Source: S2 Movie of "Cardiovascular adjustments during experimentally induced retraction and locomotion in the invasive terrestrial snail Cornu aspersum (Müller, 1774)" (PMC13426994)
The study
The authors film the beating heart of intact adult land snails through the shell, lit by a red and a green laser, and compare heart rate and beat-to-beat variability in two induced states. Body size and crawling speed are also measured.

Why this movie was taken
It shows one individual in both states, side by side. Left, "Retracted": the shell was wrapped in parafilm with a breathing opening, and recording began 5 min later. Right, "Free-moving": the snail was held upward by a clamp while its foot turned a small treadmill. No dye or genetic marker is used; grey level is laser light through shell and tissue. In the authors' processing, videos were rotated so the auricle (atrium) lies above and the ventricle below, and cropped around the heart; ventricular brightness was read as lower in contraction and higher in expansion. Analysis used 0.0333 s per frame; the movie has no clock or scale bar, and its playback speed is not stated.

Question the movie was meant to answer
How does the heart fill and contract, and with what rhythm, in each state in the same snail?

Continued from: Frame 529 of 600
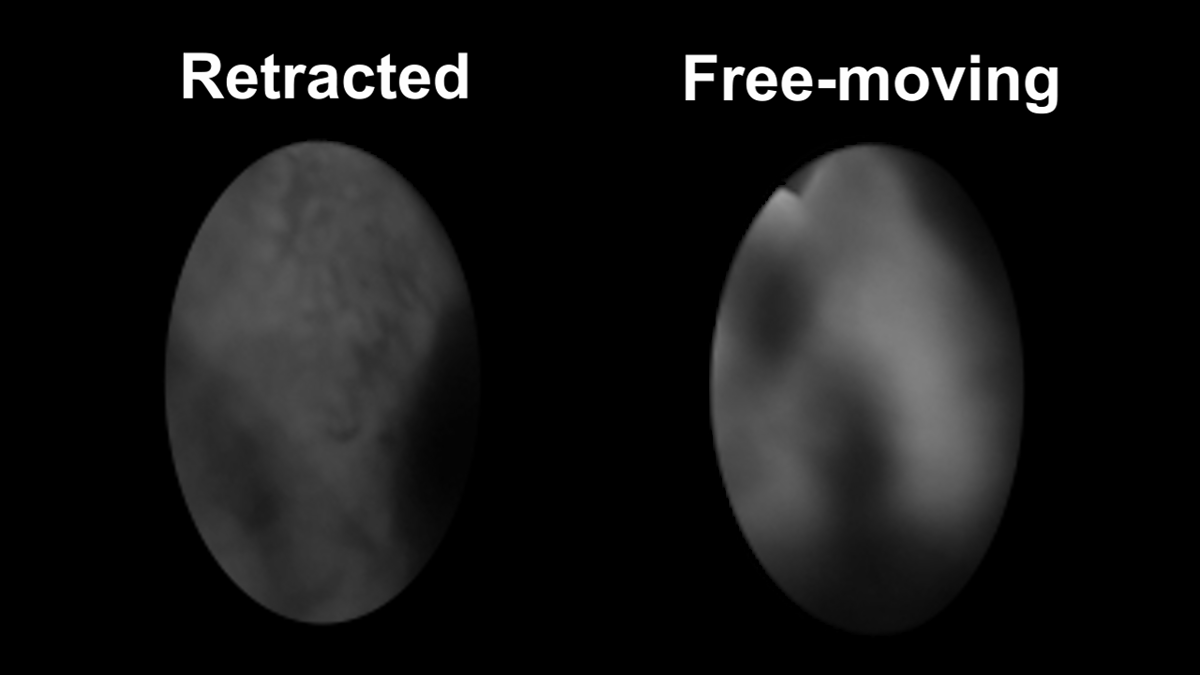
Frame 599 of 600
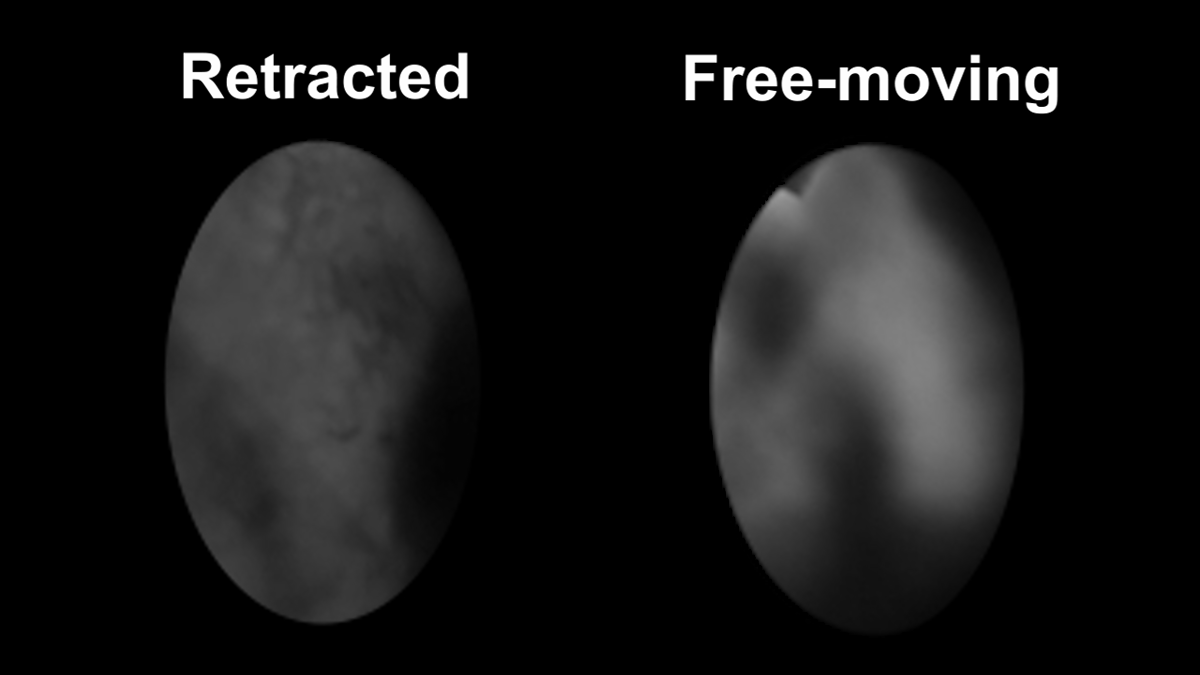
The retracted heart contracts its auricle again, after the same prelude. From about frame 539 to 567 its ventricle dims and the streaked flank pales behind a sharp lower margin, the smaller shortening seen once before each discharge. The flank then stays bright until the margin blurs near frame 577; it darkens and refolds between about 578 and 586, as expected of an emptying auricle. The ventricular region lightens until about 592, fitting filling, then begins to dim by frame 599 as ejection starts.

This discharge begins about 167 frames after the one at 411, with none between. The three intervals followed, 159, 151 and 167 frames, average about 159, or 11 per minute at matching frame rates. They vary by several percent, a hint of beat-to-beat variability from very few beats.

The crawling auricle discharges between frames 572 and 581, thirteen 36-frame cycles after frame 109, then refills behind the usual front. Its intervals spread by little more than a frame. The same snail thus keeps a fast, even beat when crawling and a beat about four times slower, with long pauses and two-step ventricular shortening, when retracted; the control mechanism remains untested.

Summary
The snail's heart appears to work as two coupled pumps. The auricle fills slowly while the ventricle empties, then discharges quickly into the relaxing ventricle. In the crawling state there are 17 abrupt withdrawals of the pale lobe, from about frame 3 to frame 577, spaced about 36 frames apart. Each withdrawal takes roughly four frames; the lobe then re-extends over about 20 frames and nearly holds until the next beat. Its excursion hardly changes, so stroke and pacemaking look stable.

In the retracted state the auricle discharges four times, starting at about frames 101, 260, 411 and 578, each time darkening and refolding as the ventricular region lightens. The ventricle then dims for nearly 40 frames while the auricle refills. A pause of about 50–70 frames follows, with slow ventricular lightening, and then a smaller ventricular shortening about 35–40 frames before the next discharge. Chamber identities remain inferred, since the valve is unresolved, but both states share the same sequence. In the paper's other movie, pauses described as maximal diastole show a pale lower chamber and a dim upper one, as this reading predicts.

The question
The movie answers most of this. The crawling rhythm is about 36 frames per beat (35–37), or 50 per minute if movie frames match recording frames; one study of this species counted 47–51 per minute before and after contact with trail mucus [PMC8158898]. The retracted auricle discharges every 151–167 frames, about 11 per minute, over four times slower. The ventricle shortens twice per retracted cycle, so a count of ventricular dimming would give about 22, in alternating short and long intervals. Filling and contraction appear as reciprocal changes in both states (crawling 109–145 and 287–319; retracted 101–151, 260–311 and 411–461). Discharge takes about two to three times longer in retraction and ejection less than twice as long, so the pause and extra step supply most of the slowing. Retracted intervals vary more, but only three were complete. Neither flow nor the cause of slowing is shown.

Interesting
1. The crawling auricle empties about three to four times faster than it refills, in every beat, and the retracted one is similarly lopsided. This could be brisk auricular contraction, or elastic recoil as the ventricle relaxes. The asymmetry is certain, its cause is not. Simultaneous electrical recording and chamber pressure would separate them.

2. The auricular tissue advances behind a front while the ventricle darkens, in both states. The ventricle may pull the auriculoventricular junction like a piston, filling the auricle by suction. I am confident of the coupling, less of suction. In a mussel, venous inflow rises during ventricular contraction [PMC5155536], which agrees. Optical coherence tomography could locate the junction, and opening the pericardium should weaken filling if suction matters.

3. The retracted ventricle shortens a second time, by roughly two-thirds as much in brightness, without a clear auricular discharge first (about 63–89, 225–258, 377–409 and 539–567). It may be a weak paired contraction of a partly filled ventricle, since its lead over the discharge is close to one crawling cycle. It could also be passive, with a swelling auricle pressing the junction down; slow mussel hearts give double-peaked optical signals whose second peak need not be an extra beat [PMC5155536]. I am certain that it recurs, unsure of its cause. Electrical recording from both chambers would decide.

